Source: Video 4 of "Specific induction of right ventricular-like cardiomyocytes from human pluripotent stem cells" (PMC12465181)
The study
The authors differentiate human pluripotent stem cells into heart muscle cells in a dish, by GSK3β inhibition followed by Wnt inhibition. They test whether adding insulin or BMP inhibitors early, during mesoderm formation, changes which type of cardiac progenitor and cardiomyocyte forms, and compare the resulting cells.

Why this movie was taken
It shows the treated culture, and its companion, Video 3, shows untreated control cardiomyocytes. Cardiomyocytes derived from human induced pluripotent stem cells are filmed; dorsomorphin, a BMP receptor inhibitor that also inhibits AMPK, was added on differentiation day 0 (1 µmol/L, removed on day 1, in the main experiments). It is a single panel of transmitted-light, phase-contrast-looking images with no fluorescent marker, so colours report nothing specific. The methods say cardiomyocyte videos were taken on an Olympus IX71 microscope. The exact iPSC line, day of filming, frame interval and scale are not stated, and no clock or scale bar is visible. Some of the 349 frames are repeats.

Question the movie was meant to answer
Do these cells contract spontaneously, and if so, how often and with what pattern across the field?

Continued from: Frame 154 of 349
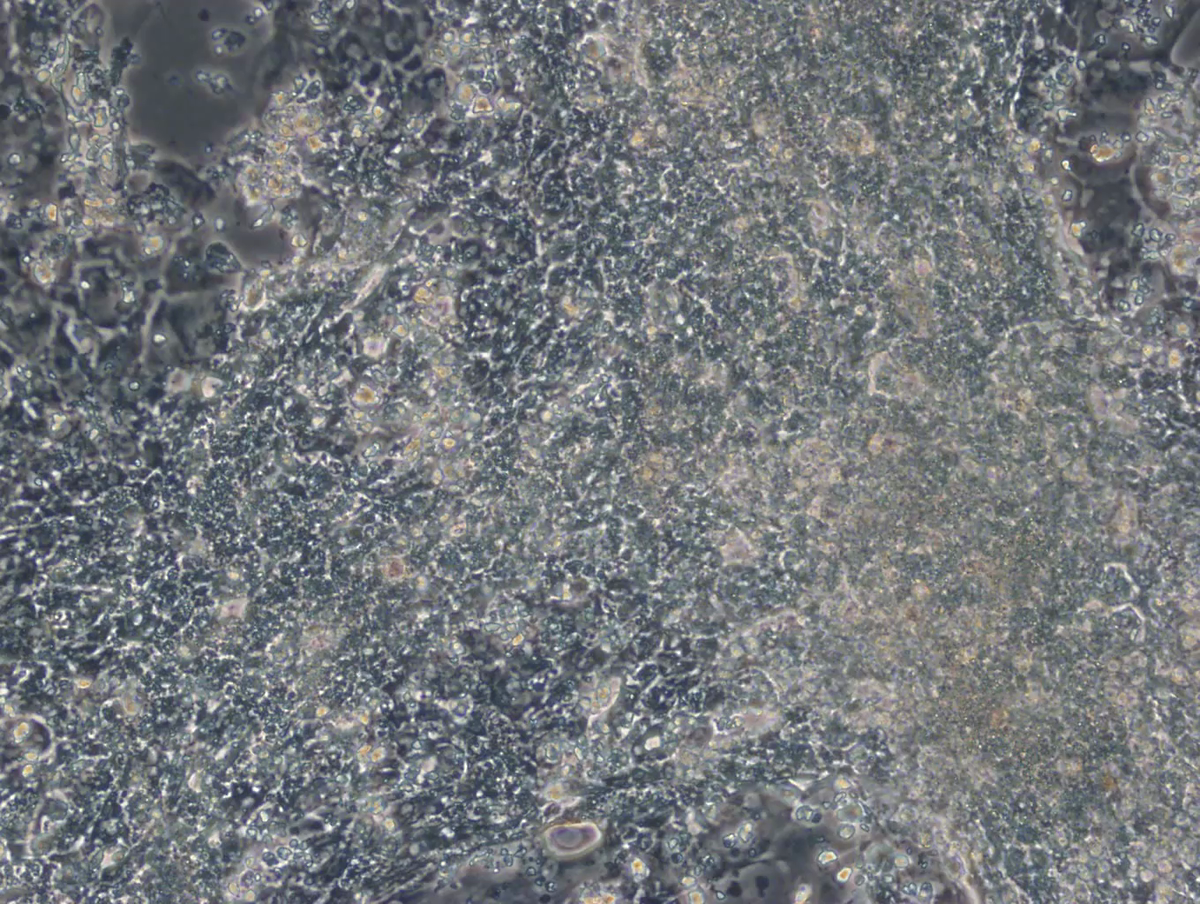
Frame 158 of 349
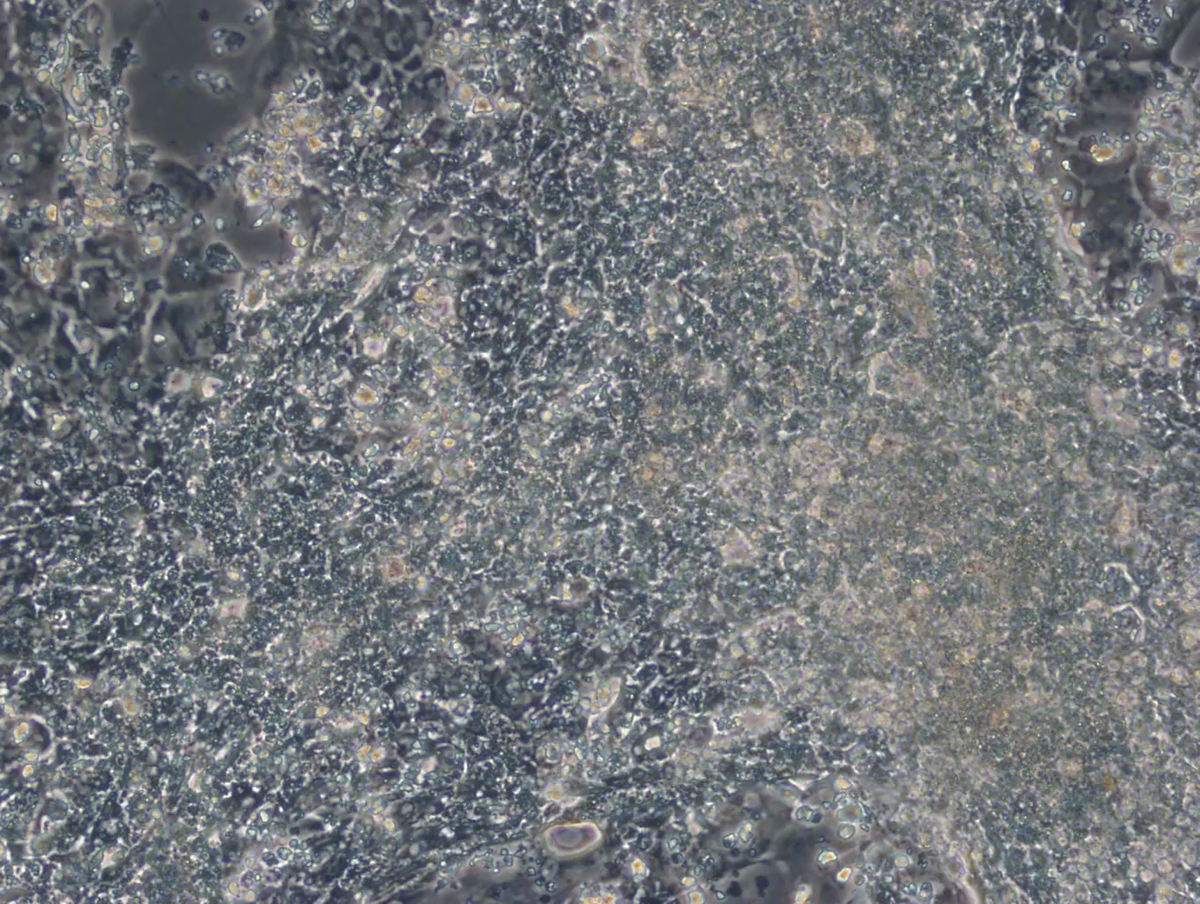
The sheet is still in diastole over these few frames, with the pale embedded cell, the elongated bright cell and the large oval cell beside the lower gap all in their resting positions. The frames are almost entirely repeats of one camera image, so they prolong the rest by very little and add nothing on rate. The cardiomyocytes' force is off and their leading cells are presumably drifting toward threshold, though nothing here reports membrane voltage.

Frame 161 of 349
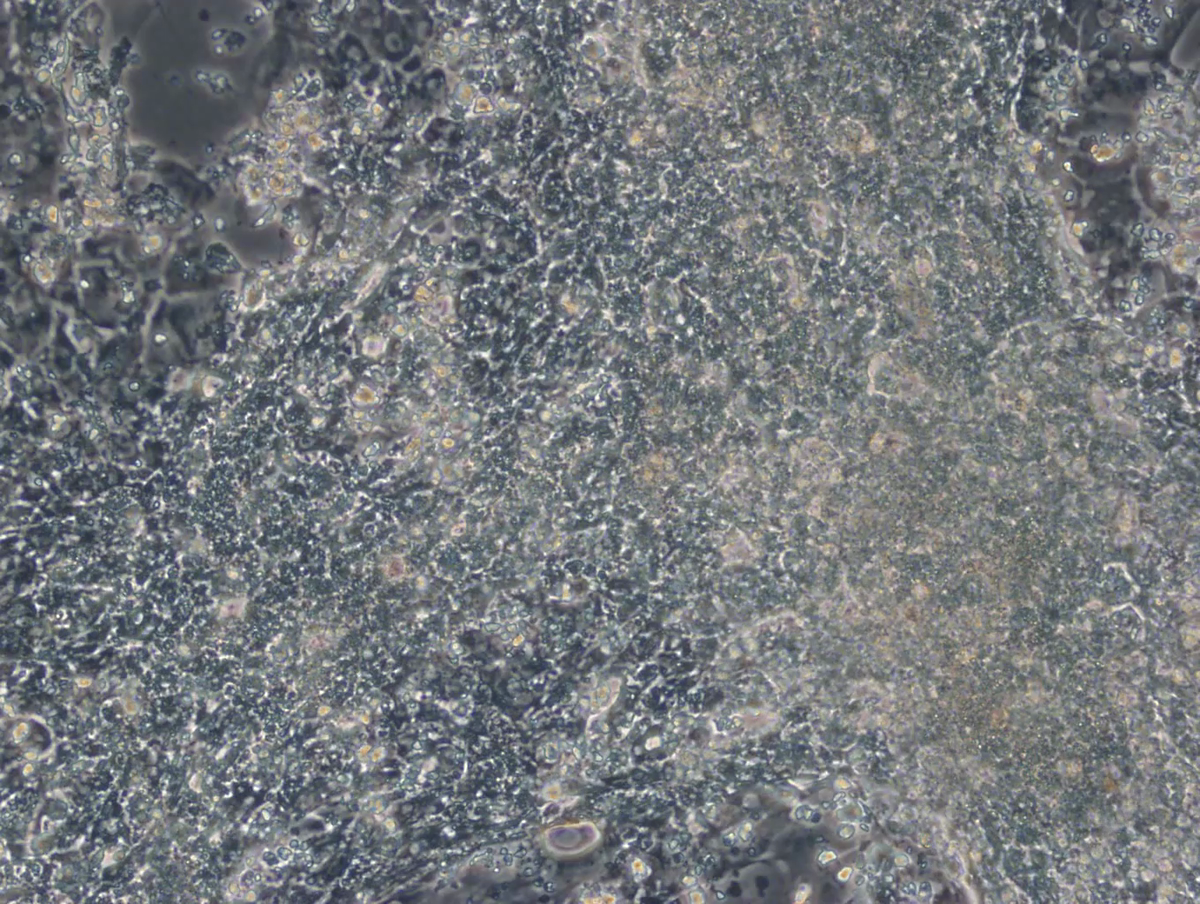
The sheet starts its second contraction. After holding still, cells over about four fifths of the field jump together in the last frame step. The pale rounded cell inside the upper-left gap is again drawn toward the gap, the large oval cell beside the lower gap again moves sideways, and the large round cell near the lower-left margin again moves outward. The map of displacements is almost identical to that of the first onset.

Such close repetition means the same cells shorten and the same neighbours are dragged each time, which random flicker could not produce. It shows spontaneous, recurring beating with a fixed mechanical pattern. Onset follows onset by 159 frames, of which about 89 were rest. The abrupt rise fits regenerative calcium release spreading faster than the camera can follow.

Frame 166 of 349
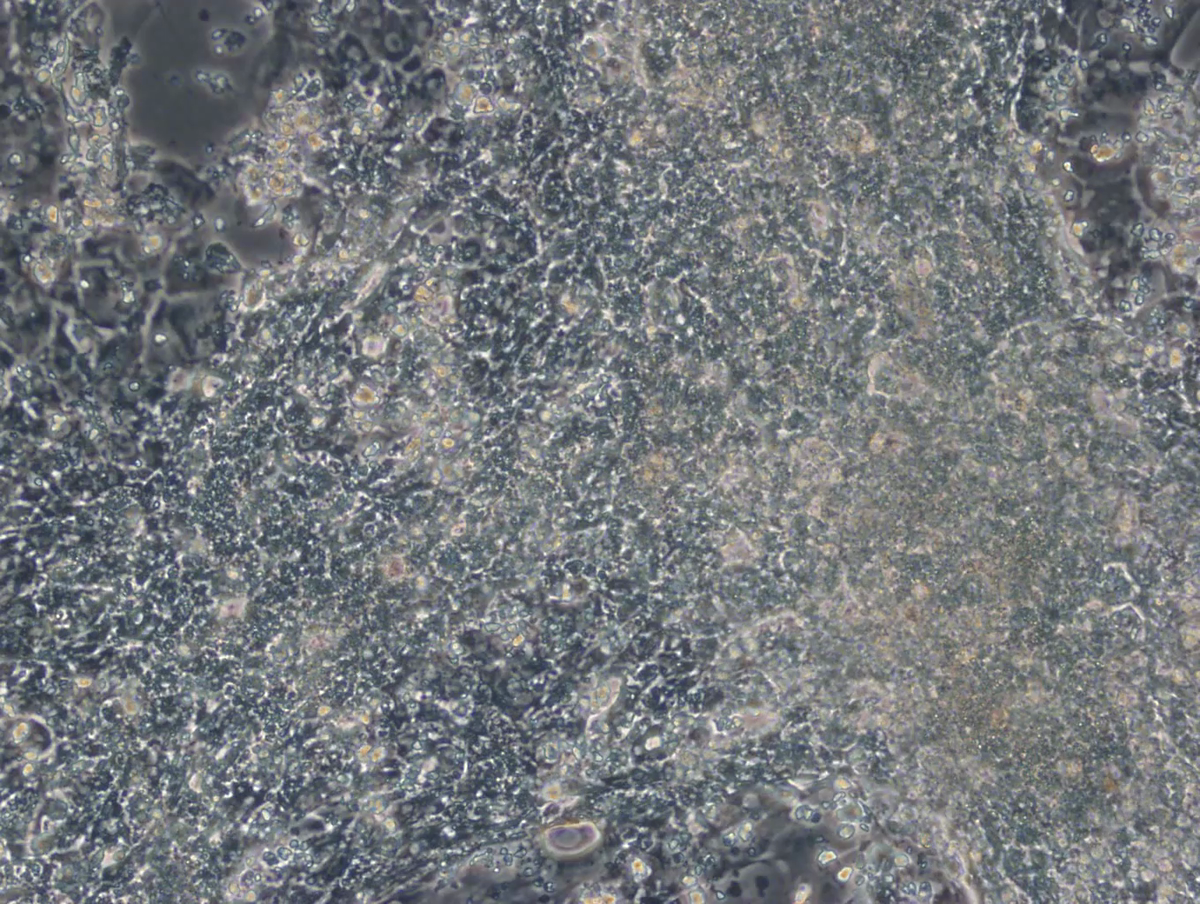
The sheet stays contracted. The pale rounded cell inside the upper-left gap remains pulled toward the gap and the large oval cell beside the lower gap remains shifted, so the second beat has neither ended nor failed. These frames only repeat the camera image in which the contraction appeared, which explains why no cell seems to move farther or spring back. How tension develops between the two camera exposures cannot be seen, and the stillness is no evidence of rest.

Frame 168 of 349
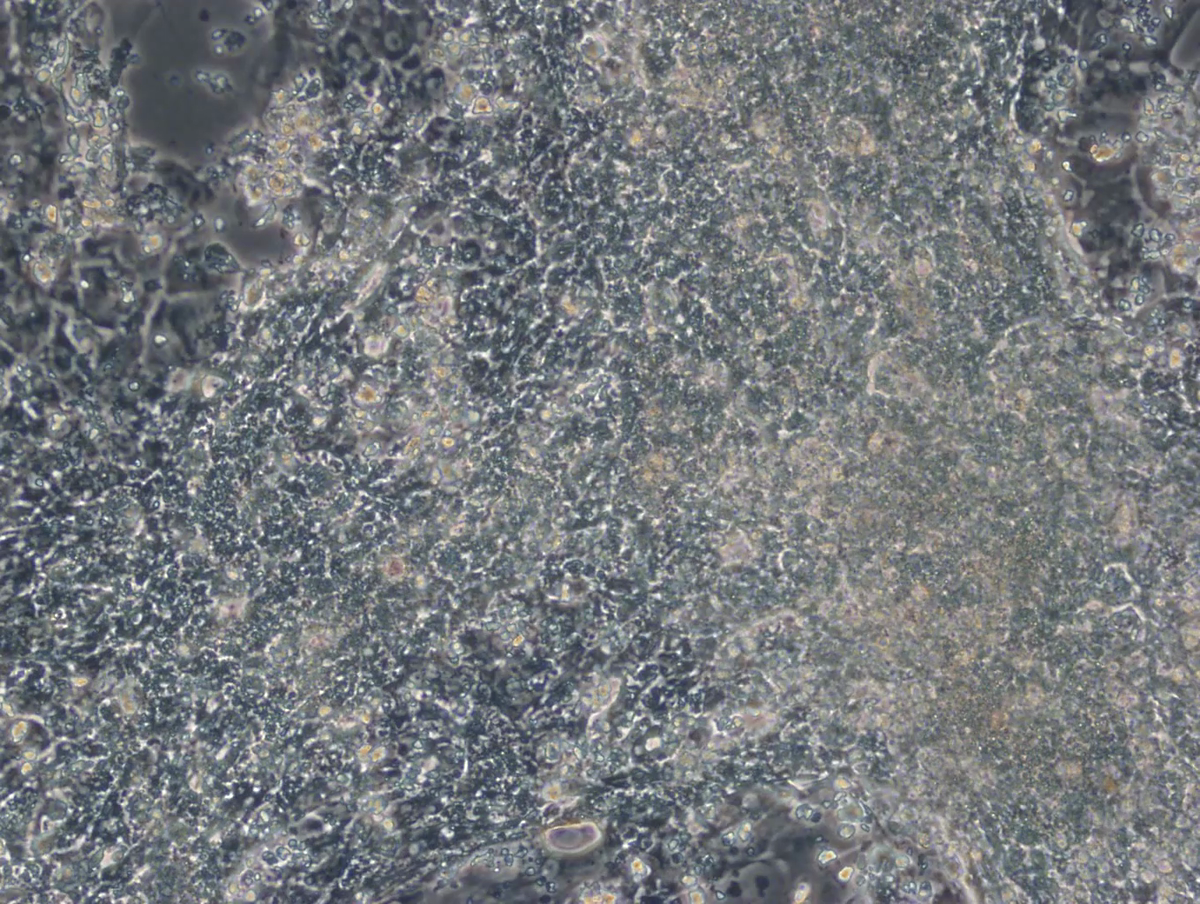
The second contraction reaches its full extent. The dense lower-left part now moves strongly, with its large round cell more than twice as far from rest as before, and the thick part between the right-hand and lower gaps shifts further too. Inside the upper-left gap the pale rounded cell reverses from its pull toward the gap to a pull away from it, and the thin dark cell at the gap's edge is tugged. All this repeats the first beat closely.

As then, the upper part and the border of the right-hand gap were almost fully displaced one camera image earlier, while the lower-left had covered about two thirds of its path. The same order twice suggests a repeatable activation sequence, from the upper or right side toward the lower left, rather than chance. Regional differences in how fast cells build force could give the same order: in other iPSC-derived sheets the order of contraction does not always follow that of excitation (PMC7511828).

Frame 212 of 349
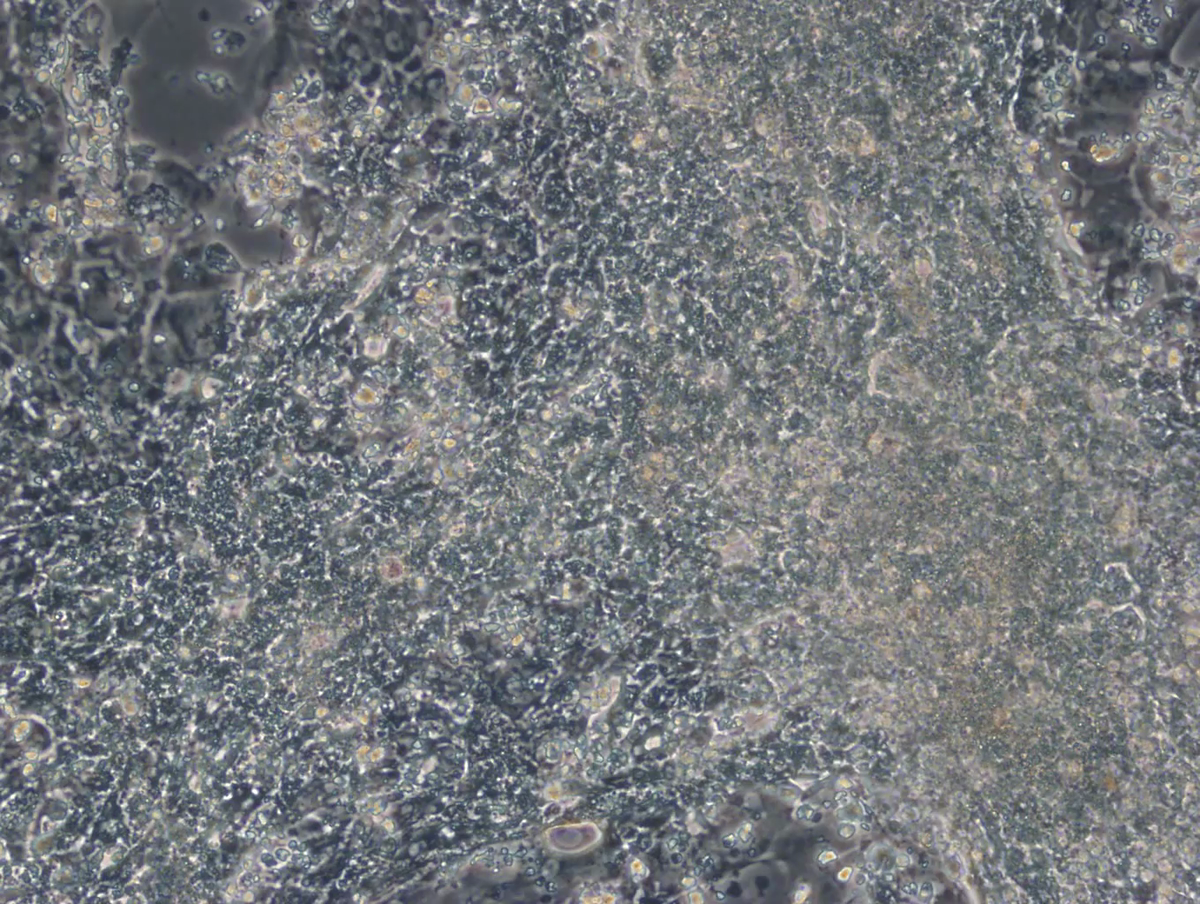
The sheet remains contracted through this stretch while part of the tension eases. Average displacement falls by roughly a third and then stays level, as in the first beat. The large round cell near the lower-left margin returns and slightly overshoots, cells inside the upper-left gap slip much of the way back, and the small rounded cell deeper in the left side is drawn steadily farther from rest. The late pattern matches the late pattern of the first beat but not the early pattern of this one.

The repeat makes an orderly handover between groups of cells likely: some shorten and relax early, while others hold on and stretch or shift the ones that have let go. Differences in action-potential length or in calcium reuptake among cells of a mixed sheet would do this, as would slow elastic creep. The movement cannot separate these.

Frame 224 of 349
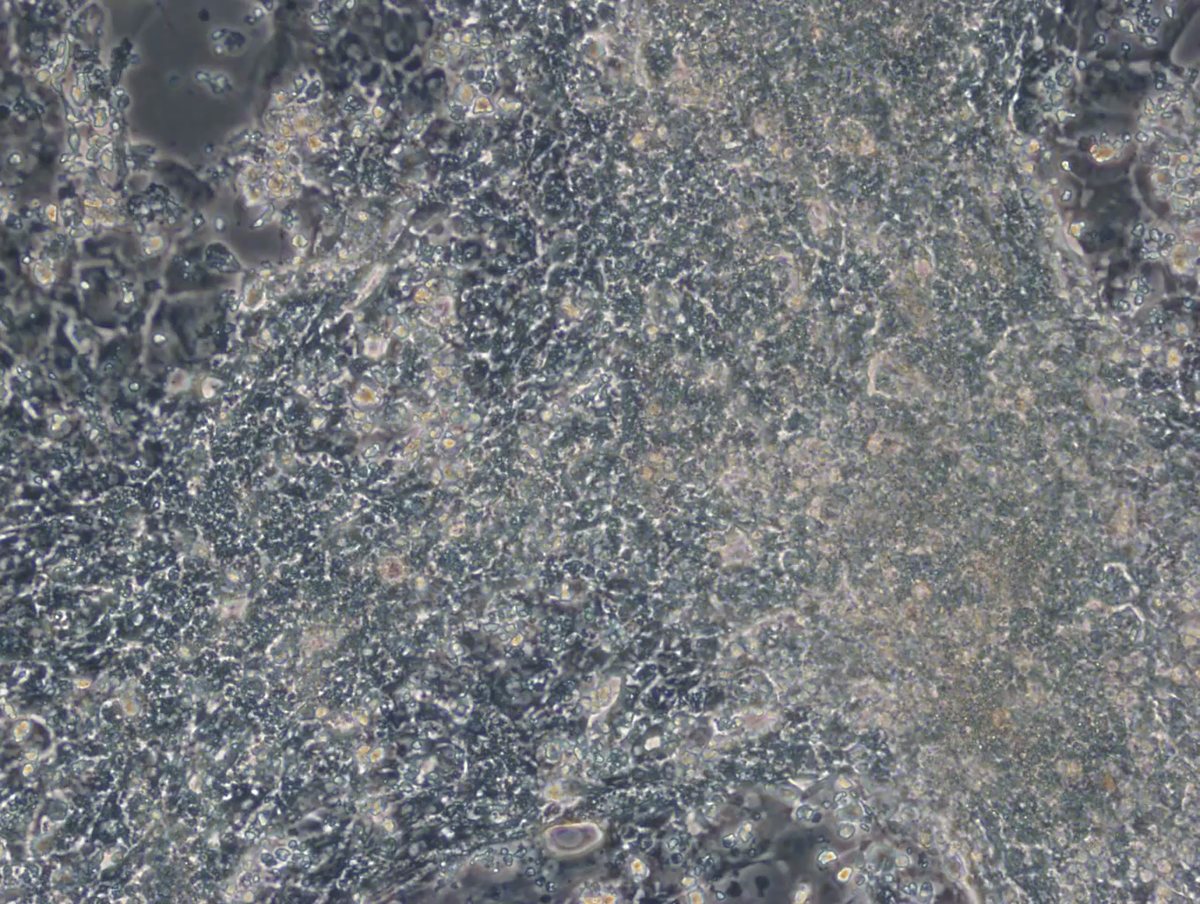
The sheet begins to let go, unevenly. Partway through this stretch the upper part, the centre and the thick part between the right-hand and lower gaps move a good share of the way back toward rest, and the large oval cell beside the lower gap is back in place. The dense lower-left part still holds most of its displacement, and the small rounded cell there is even drawn slightly farther, as if the contraction left on that side pulls against tissue that has just slackened.

The lower left was also late to reach full displacement in this beat. A region that is activated later should repolarize later too, so the order of release supports an activation sequence across the sheet, although cells with a longer plateau or slower calcium removal there would look alike. The camera gives too few images per beat to time the delay.

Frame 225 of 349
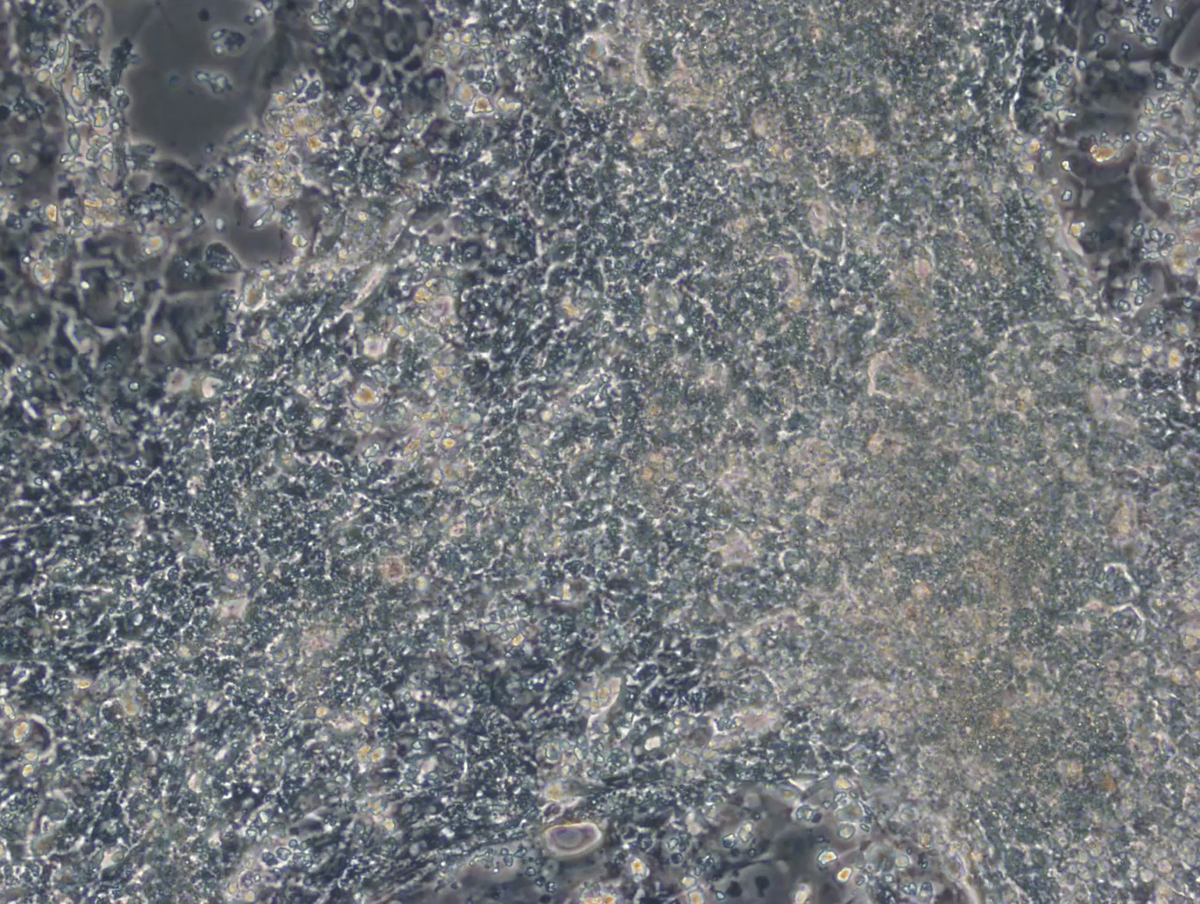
The sheet completes its relaxation in this single frame step. The dense lower-left part springs back, with the pale flattened cell and the large round cell near the margin returning to within a fraction of their displacement, and almost nothing in the field remains shifted. The sharpening of granules and borders accompanies this return.

The second contraction thus lasted 64 frames, close to the first, and again ended abruptly after a long hold. Two beats of nearly the same length, separated by a long rest, suggest that the duration of contraction is set by the cells themselves, through the length of the action potential and the pace of calcium removal, and not by the camera's timing. The sharp changes at frames 65 and 161 are likewise the release of the first beat and the onset of the second.

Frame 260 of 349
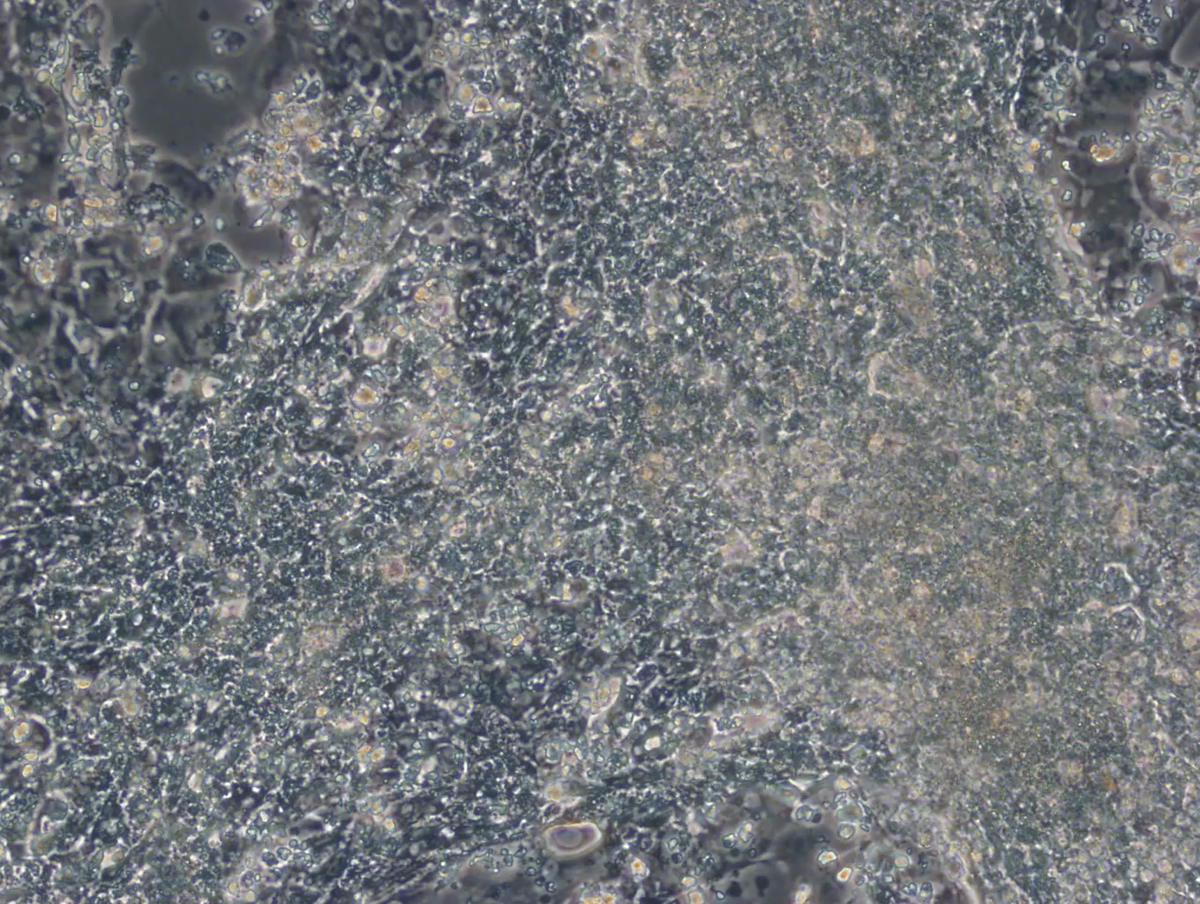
The sheet rests over these 35 frames. The pale flattened cell, the large round cell near the lower-left margin and the flat cells at the upper-left gap stay within a small fraction of the displacement they showed during the contraction, and any slow creep is about a tenth as large. The cardiomyocytes are in diastole, with their leading cells presumably depolarizing toward the next threshold.

The rest after the first beat lasted about 89 frames, so a further wait here would not be surprising. So far the sheet has spent somewhat more time at rest than contracted, with contractions that are long in relation to the cycle. Because the frame interval is unknown, the rate can be given only in frames: one interval of 159 frames from onset to onset.

